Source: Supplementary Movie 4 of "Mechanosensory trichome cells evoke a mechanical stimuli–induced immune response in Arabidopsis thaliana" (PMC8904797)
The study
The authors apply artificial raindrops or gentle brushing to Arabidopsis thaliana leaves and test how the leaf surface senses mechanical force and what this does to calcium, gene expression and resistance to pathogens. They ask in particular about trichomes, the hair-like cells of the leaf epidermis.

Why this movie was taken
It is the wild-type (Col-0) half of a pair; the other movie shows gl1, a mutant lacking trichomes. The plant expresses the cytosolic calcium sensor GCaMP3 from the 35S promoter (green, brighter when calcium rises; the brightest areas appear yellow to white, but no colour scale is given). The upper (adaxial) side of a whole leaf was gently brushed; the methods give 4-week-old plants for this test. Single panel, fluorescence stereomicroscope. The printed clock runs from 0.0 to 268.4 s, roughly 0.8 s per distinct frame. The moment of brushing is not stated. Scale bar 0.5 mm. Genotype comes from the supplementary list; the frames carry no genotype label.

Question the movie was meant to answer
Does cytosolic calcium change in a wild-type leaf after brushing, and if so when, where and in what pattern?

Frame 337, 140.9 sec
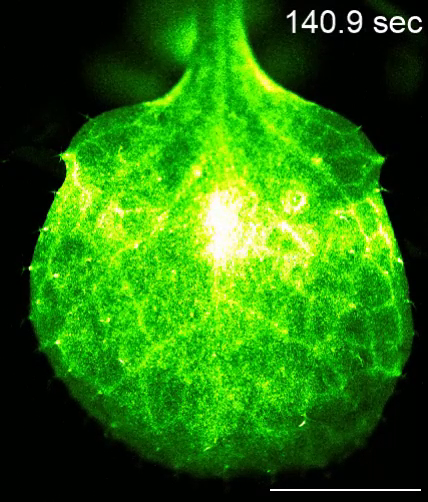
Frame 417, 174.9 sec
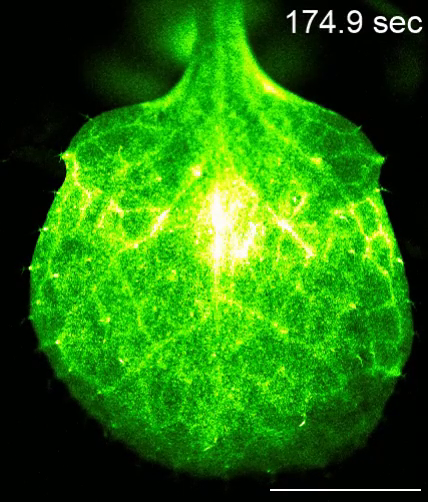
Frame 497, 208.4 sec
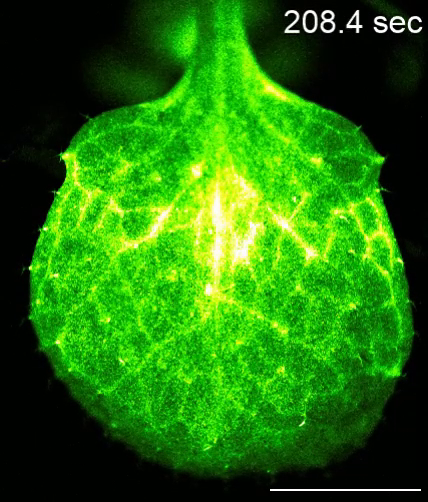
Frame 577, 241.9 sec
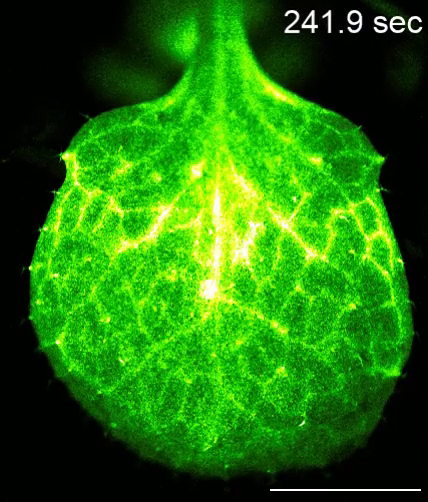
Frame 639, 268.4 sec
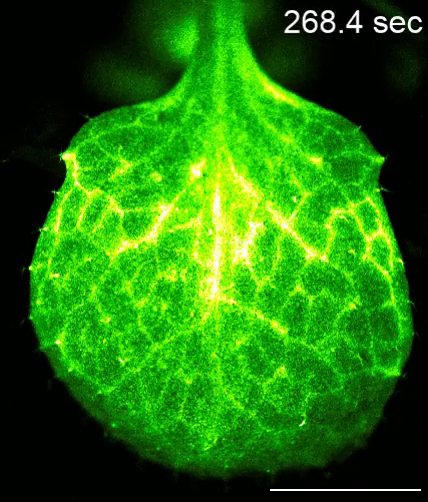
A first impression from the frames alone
The vein segment that stands out most runs under the strongest ring cluster, suggesting epidermal rings hand a signal down to veins. Seen: the bright streak that emerges at about 119-129 s runs through the area occupied at 44-106 s by the strongest merging rings, and it remains bright after they dissolve. It follows a vein visible at rest. Inference: a messenger or calcium signal from trichome-centred rings may reach the underlying bundle after tens of seconds and last longer there, or the streak was active all along and was masked by ring signal. Established: other Arabidopsis work reports prolonged midrib calcium after touching nearby trichomes. A trichome-to-vein transfer with a measurable delay would be a route from a local hair to the rest of the leaf.

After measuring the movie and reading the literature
Long-lasting vein glow follows where brush pressed
In one brushed leaf, veins stay bright with calcium for minutes mainly in the strip that lit up at once as the brush left, whether or not a strong hair-centred ring lies above them, so the movie gives no good evidence that rings hand a signal down to veins.

Brushing this wild-type leaf first lights scattered surface cells and trichome bases, then rings around trichomes, then a broad glow, and finally veins. The first reader picked out one right lateral-vein segment beneath the strongest rings and asked whether the rings had passed it a signal.

Two things limit any answer. The tests that would decide cause (single-trichome bending, known force, depth imaging, unsaturated data) cannot be run on this movie. And the trichome-less leaf does not repeat the pattern at strength: none of its 130 vein pieces exceeds 100 index units, where the wild-type median is 92, and its early signal hardly predicts its late veins.

The streak itself is real. It follows a resting vein, and its contrast rises from about zero at 75 s to 200 at 175 s. It is not the standout: right-margin, far-left and left-lateral veins end in the same range.

What best predicts a bright vein at the end is the glow present in the first clear frames after brushing. In that band 41 of 55 pieces end above 100; where early glow was weakest, 3 of 44 do. No shifted version of the early map does as well (0 of 400), and masking rings keeps the relation. In the inner leaf (62 pieces) early glow predicts and ring distance does not (0.62 and -0.04). Seven of 11 band pieces at least 25 px from a ring also brighten. The stroke is drawn starting near the petiole, so I infer, without force data, that this band was loaded first.

Several results favour the rings. Pieces near rings are brighter inside the band (p=0.008), at middle glow (p=0.045) and with weaker glow pooled (p=0.016); one piece beside a ring brightens with almost no early glow. Shifted ring maps give p from 0.05 to 0.31, so this excess is borderline after clustering.

Timing does not show a hand-off. At the ring centre vein and flank peak together, and the streak appears mainly because the flank fades. Off-centre, the vein rises genuinely later, 182-203 s against 88-121 s, spreading both ways at ring-like pace, compatible with either idea.

One gl1 site, the tip midrib, shows flash, diffuse rise, then a weak vein-confined streak. It shows that trichomes are not required for a small late vein signal there, and no more.

The paper prints the bright veins (Fig. 5a, 180 s) without discussing them, and two-peaked whole-leaf traces (Fig. 5b). PMC10511701 already reports prolonged main-vein calcium after trichome touch. What remains new is a one-leaf map, of low interest until the single-trichome test is done.

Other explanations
1. Ring-to-vein signal: about 20%. For: the three near-ring comparisons above, two-way spread from the ring site, weak gl1 response, and trichome-touch raising main-vein calcium in PMC10511701. Against: ring distance given early glow does not beat shifted ring maps at any of 4 ring thresholds (p=0.05, 0.13, 0.06, 0.31; two are borderline), is nil in the inner leaf (-0.04, n=62), and vein and flank peak together at the ring centre. Test needed: bend one trichome over a vein and one over an areole. Cannot be run here.
2. Pure masking, vein lit all along: about 15%. For: joint rise and fall at the ring centre. Against: off-centre vein peaks come about 60-100 s after flank peaks. Test needed: unsaturated, depth-resolved data.
3. Regional sensitivity (basal lamina or thicker veins respond more, whatever the contact): about 10%. For: flipped-map result 0.39. Against: true early map does better (0.57). Resting vein contrast does not predict late contrast positively (rho -0.20).
4. Streak is epidermal, or focus, drift or display artefact: about 5%. Against: narrow lines match resting veins; shifts below 1 px. Depth is untested; saturation does distort timing.

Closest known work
Nearest: PMC10511701 (opened). Touching trichomes near the main vein raised calcium in trichomes and main vein (n=21 touched, 18 control), still elevated after 120 s. Same: trichome touch and prolonged vein calcium. Differs: main vein, toothpick on trichomes, no map of lateral veins, no comparison with directly loaded area in the passages read.
PMC9586480 (opened): trichome bending and wounding give radial waves that slow with distance, explained by diffusing amino acids. Differs: no late lateral-vein streak after brushing in the passages read.
PMC12054841 (opening only): hydromechanical model of wound signals. PMC12411437 and PMC10582025 (openings only): wound- and volatile-triggered calcium.
Left as new: only the map, in one leaf, of late lateral-vein brightness against early glow and ring distance.

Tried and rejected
Ring dose at 48-75 s (rho 0.69 with late contrast) rejected as a test because it includes the band glow. Onset against ring distance (rho -0.20, p=0.035 by distance sign used: nearer is earlier, weakly) is in favour of the ring idea but contrast onsets are distorted by rings and saturation. My earlier statement that ring proximity makes no difference outside the band holds only for early glow <=40 (p=0.33); it fails at 40-100 and when pooled. My earlier use of gl1 as the strongest control is withdrawn: it is one site of four traced (midrib +7, left lateral +13, a spot +33, tip +43 from rest to end), and leaf-wide it does not repeat. In gl1 several pieces away from contact rise to 30-45 units within 20 s of brushing; a 28 px resting shift makes rest-subtracted contrast there unreliable. Left-margin pieces remain in the n=124 statistics; the n=62 test drops them. Distances are in pixels because the scale bar seemed short against Movie 2.

